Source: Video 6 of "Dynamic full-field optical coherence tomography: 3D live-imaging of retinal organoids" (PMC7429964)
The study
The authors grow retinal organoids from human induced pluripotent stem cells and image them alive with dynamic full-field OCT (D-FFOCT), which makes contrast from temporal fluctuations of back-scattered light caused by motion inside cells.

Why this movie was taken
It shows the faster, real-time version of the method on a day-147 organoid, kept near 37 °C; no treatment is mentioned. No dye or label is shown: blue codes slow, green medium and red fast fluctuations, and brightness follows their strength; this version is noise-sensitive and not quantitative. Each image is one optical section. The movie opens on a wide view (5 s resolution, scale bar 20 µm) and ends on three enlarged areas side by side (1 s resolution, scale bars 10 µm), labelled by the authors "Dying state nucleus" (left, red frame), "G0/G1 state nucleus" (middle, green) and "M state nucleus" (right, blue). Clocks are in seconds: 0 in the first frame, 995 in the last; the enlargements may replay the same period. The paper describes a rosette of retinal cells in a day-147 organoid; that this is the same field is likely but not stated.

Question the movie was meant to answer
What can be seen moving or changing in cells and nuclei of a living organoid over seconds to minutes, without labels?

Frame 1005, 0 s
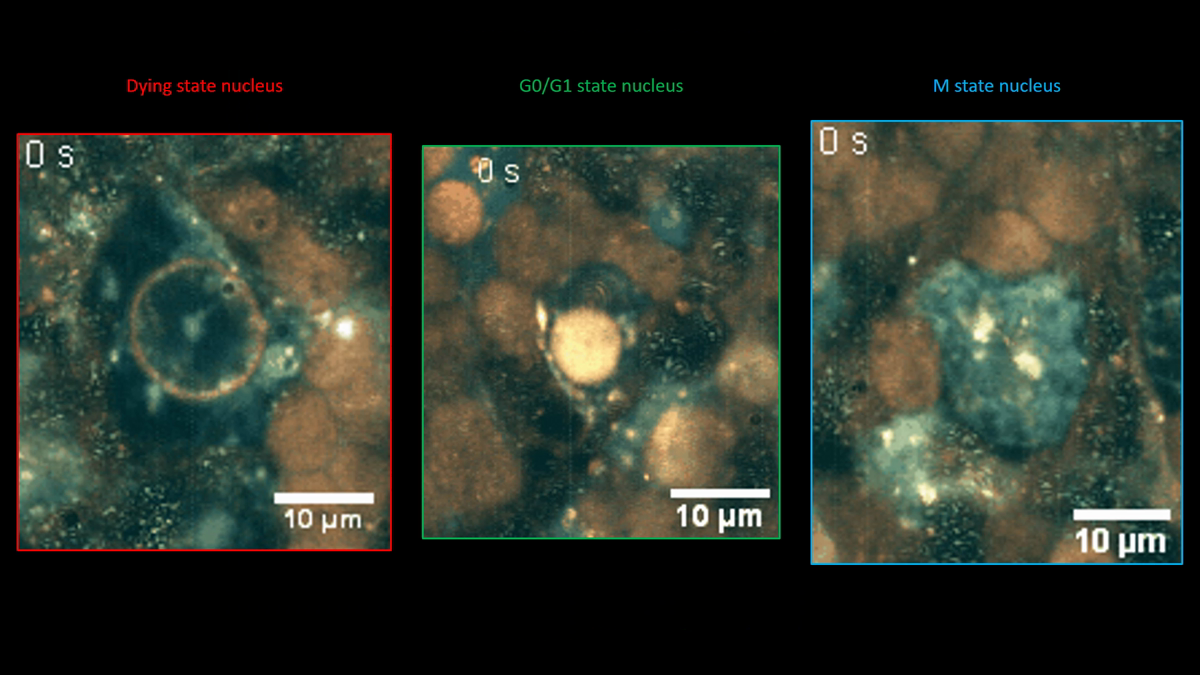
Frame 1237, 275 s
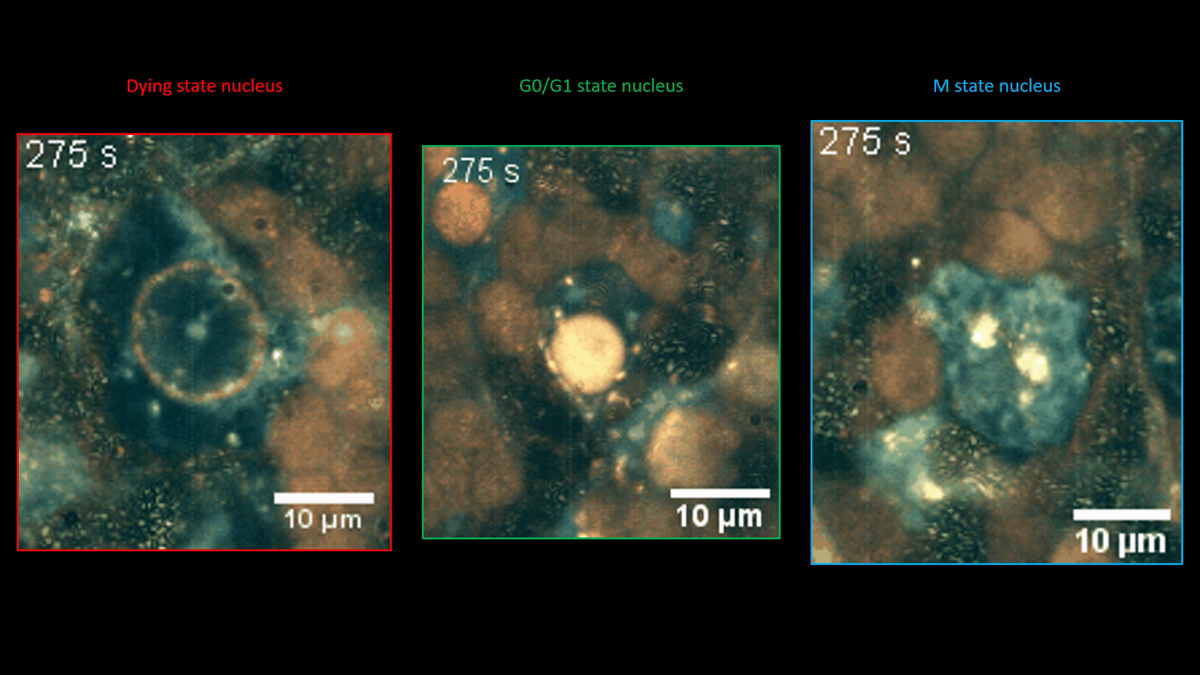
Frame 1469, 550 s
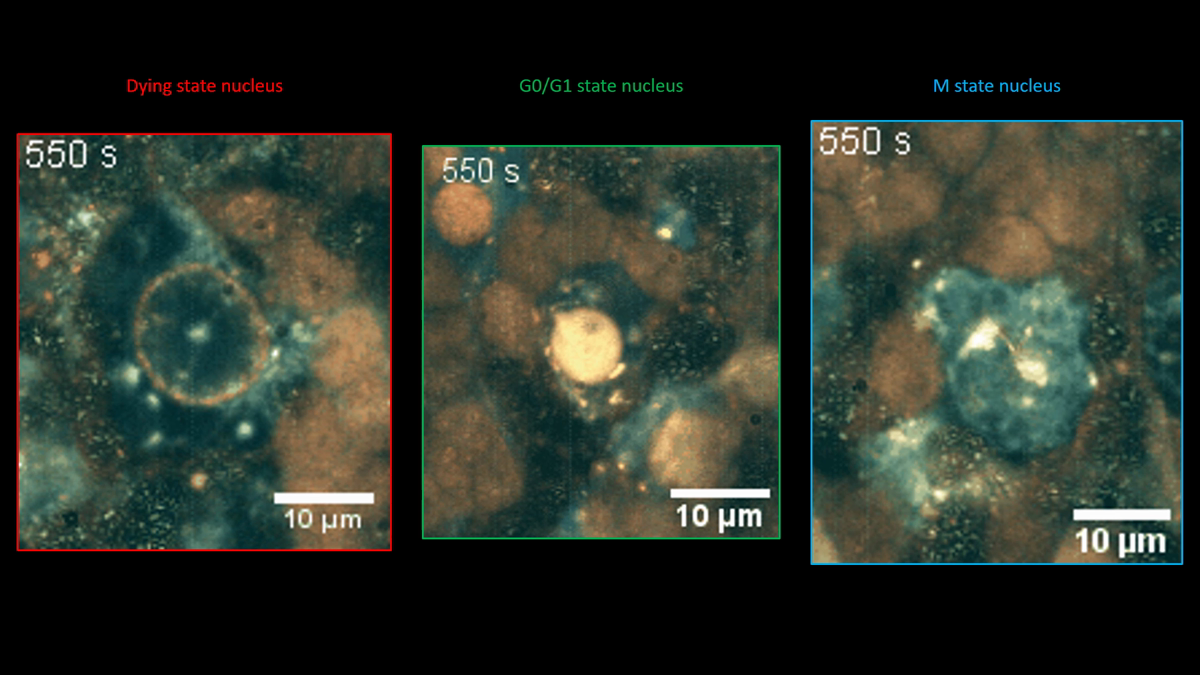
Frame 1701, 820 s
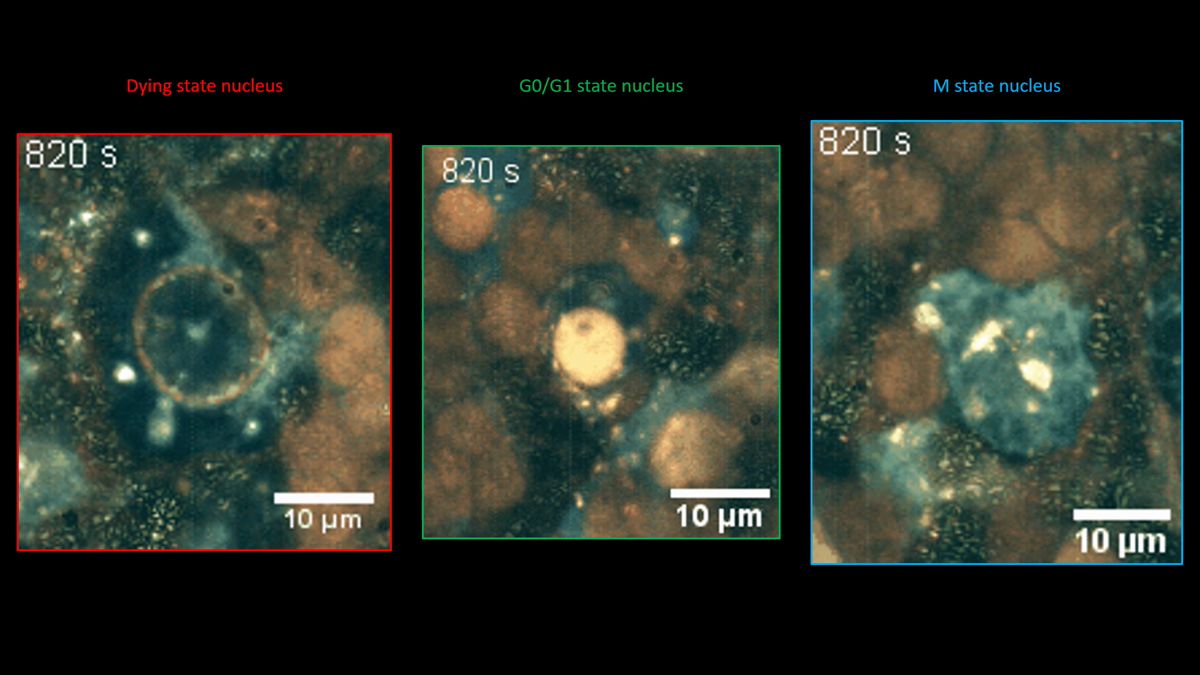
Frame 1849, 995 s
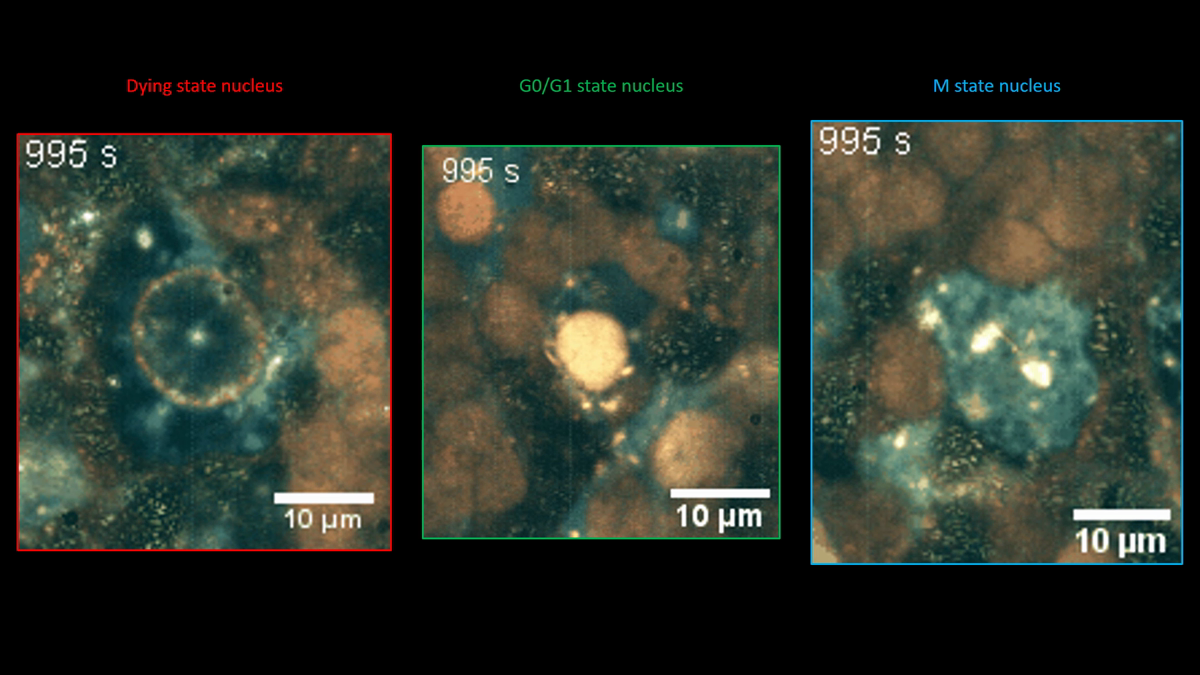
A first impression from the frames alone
Two clusters stay linked by a thin strand for over 16 minutes without separating, so the mitotic label looks doubtful. Frames: two compact, strongly fluctuating clusters change outline repeatedly (blocky, rounded, angular, then one a smooth oval) but stay about 6 µm apart. A thin strand runs along the line joining them, in fragments early, clear by about 495 s and still present at 995 s. A tiny spur or spot beside the strand recurs at about 60, 275, 685 and 820 s. The cell stays irregular, with no rounding or furrow. Established: anaphase normally separates chromosomes by micrometres within minutes, and retinal progenitors divide at the apical surface, whereas this cell is tens of micrometres from the rosette core. Inference: two organelle hubs (lysosomes, phagosomes or mitochondria) joined by a tubule or track would fit a fixed spacing with changing shapes and a side spur. A chromatin bridge or a stalled mitosis remains possible.

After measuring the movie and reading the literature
A cell labelled "dividing" does not visibly divide
In one lab-grown human retina, the one cell labelled as dividing keeps two bright, shape-shifting clusters about 6 micrometres apart, joined by a thin strand, for over 16 minutes without separating, which makes normal division unlikely but leaves open what the clusters are.

What is missing comes first: no DNA, phospho-histone H3 or organelle marker exists for this cell, no depth stack was shown, and no other movie opened (0 of 2) can resolve such a structure. The claim concerns one cell of one.

The authors read two bright bodies in a still as a nucleus with 'chromosomes already divided' (Fig. 2g), while the text says only that the state 'may correspond' to M. The movie tests whether those bodies behave like separating chromosomes.

Seen: over 995 s and 199 distinct time points the centres stay 6.2 ± 0.2 µm apart, with at most 0.3 µm net change. The cell remains about 20.6 by 15.5 µm, irregular and unfurrowed, about 56 µm from the rosette core. A thin kinked strand joins the bodies; it beats random cytoplasmic paths in 17 of 20 time averages, and is unclear from 50 to 200 s. An earlier straight-line test was mostly negative. A side spot is permanent, not recurring.

The bodies also change outline. Self-overlap falls to 0.31-0.46 in 800 s, against 0.68-0.76 for two nuclei. This is weaker than it looks: small objects lose overlap easily, re-centring raises the values to 0.58-0.75, and the Methods allow about 1.4 µm of axial drift. The surroundings also change, though much less (correlation 0.93 against 0.49).

The same method has shown a retinal progenitor finishing mitosis in 16 minutes, as a sphere near the lumen (PMC10539404). Against that, normal anaphase or telophase here is very unlikely (inference).

Inferred: two clusters of active organelles or inclusions linked by a tubule or track, in a non-dividing cell (about 68%). A halted division with a chromatin bridge (about 17%) remains open. It is favoured by the fixed spacing, by brightness similar to a bright nucleus, and by the absence of any convincing separate nucleus. A smooth disc that seemed to be one failed a time-split check.

New, therefore, is a narrow correction: for this single cell, the published mitosis suggestion is not borne out by the accompanying movie, and the strand and persistence are not mentioned in the text, figure or supplement text I read. What the clusters are, what the strand is, and whether it holds them apart are untested.

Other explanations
1. Normal anaphase or telophase (the authors' suggestion): about 4%. For: two bodies as bright as a bright nucleus, no nuclear membrane visible. Against: no separation, rounding, furrow or daughter cells in 16.6 min.
2. Stalled or failed division, or chromatin bridge: about 17%. For: fixed spacing, strand on the joining line, no visible nucleus; chromatid bridges occur when segregation fails. Against: small plastic bodies, side spot, irregular unrounded cell. Only a DNA marker could exclude it.
3. Bodies inside one very large nucleus: about 5%. Against: teal body about 238 µm² against 59 µm² for a neighbouring nucleus.
4. Artefact or chance alignment in depth of the strand, or shape change mainly from defocus: about 6%. For: drift figure in Methods, 3 of 20 early bins below control. Against: 17 of 20 bins above control, steady sharpness, clusters change much more than surroundings.
Engulfed debris in a phagocyte is included in the leading explanation.

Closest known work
NEAREST: PMC10539404 (opened, passage and legend read, figure not seen): D-FFOCT of a retinal progenitor completing mitosis in 16 min, spherical, mitotic cells near the lumen. Same method and tissue; younger organoid, opposite behaviour. Left as new: only that this D147 cell, published as suggested M state, keeps its two bodies at fixed spacing with a strand.
PMC7429964 (source, opened): same cell, still image read as suggested mitosis.
PMC13405923 (opened, passages): 'large bright dynamic pockets' of unknown origin in cultured iPSC-derived Müller glia; similar compartments, no linked pair.
PMC13039945 (opened, passages): low-frequency filamentous networks in hepatocytes, likely mitochondrial; no paired clusters.
PMC2727499 (opened, passages): zebrafish condensin mutants, chromatid bridges; prometaphase to anaphase 7-12 min, 12-18 min when delayed.
PMC5110243 (opened, passages): mitosis in human cerebral organoids; cleavage plane judged 2.2 min after anaphase onset.
PMC12459091 (abstract only): lysosomal tubulation; a possible kind of strand, no direct match.

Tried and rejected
Straight-profile strand test: came out mostly negative, replaced by the ridge-path test; the change of test was made after seeing the strand, so it is not blind. Smooth disc as the nucleus: rejected after the time-split check. Recurring side spur: rejected, the spot is constant. Satellite 'merging': seen as disappearance, fusion not shown. Transport along the strand: no clear directed track in the kymograph. Size-matched shape control on a small bright patch: script error, not obtained. Hue as chromatin marker: not used, display non-quantitative. Literature search on late-stage proliferation: nothing usable.

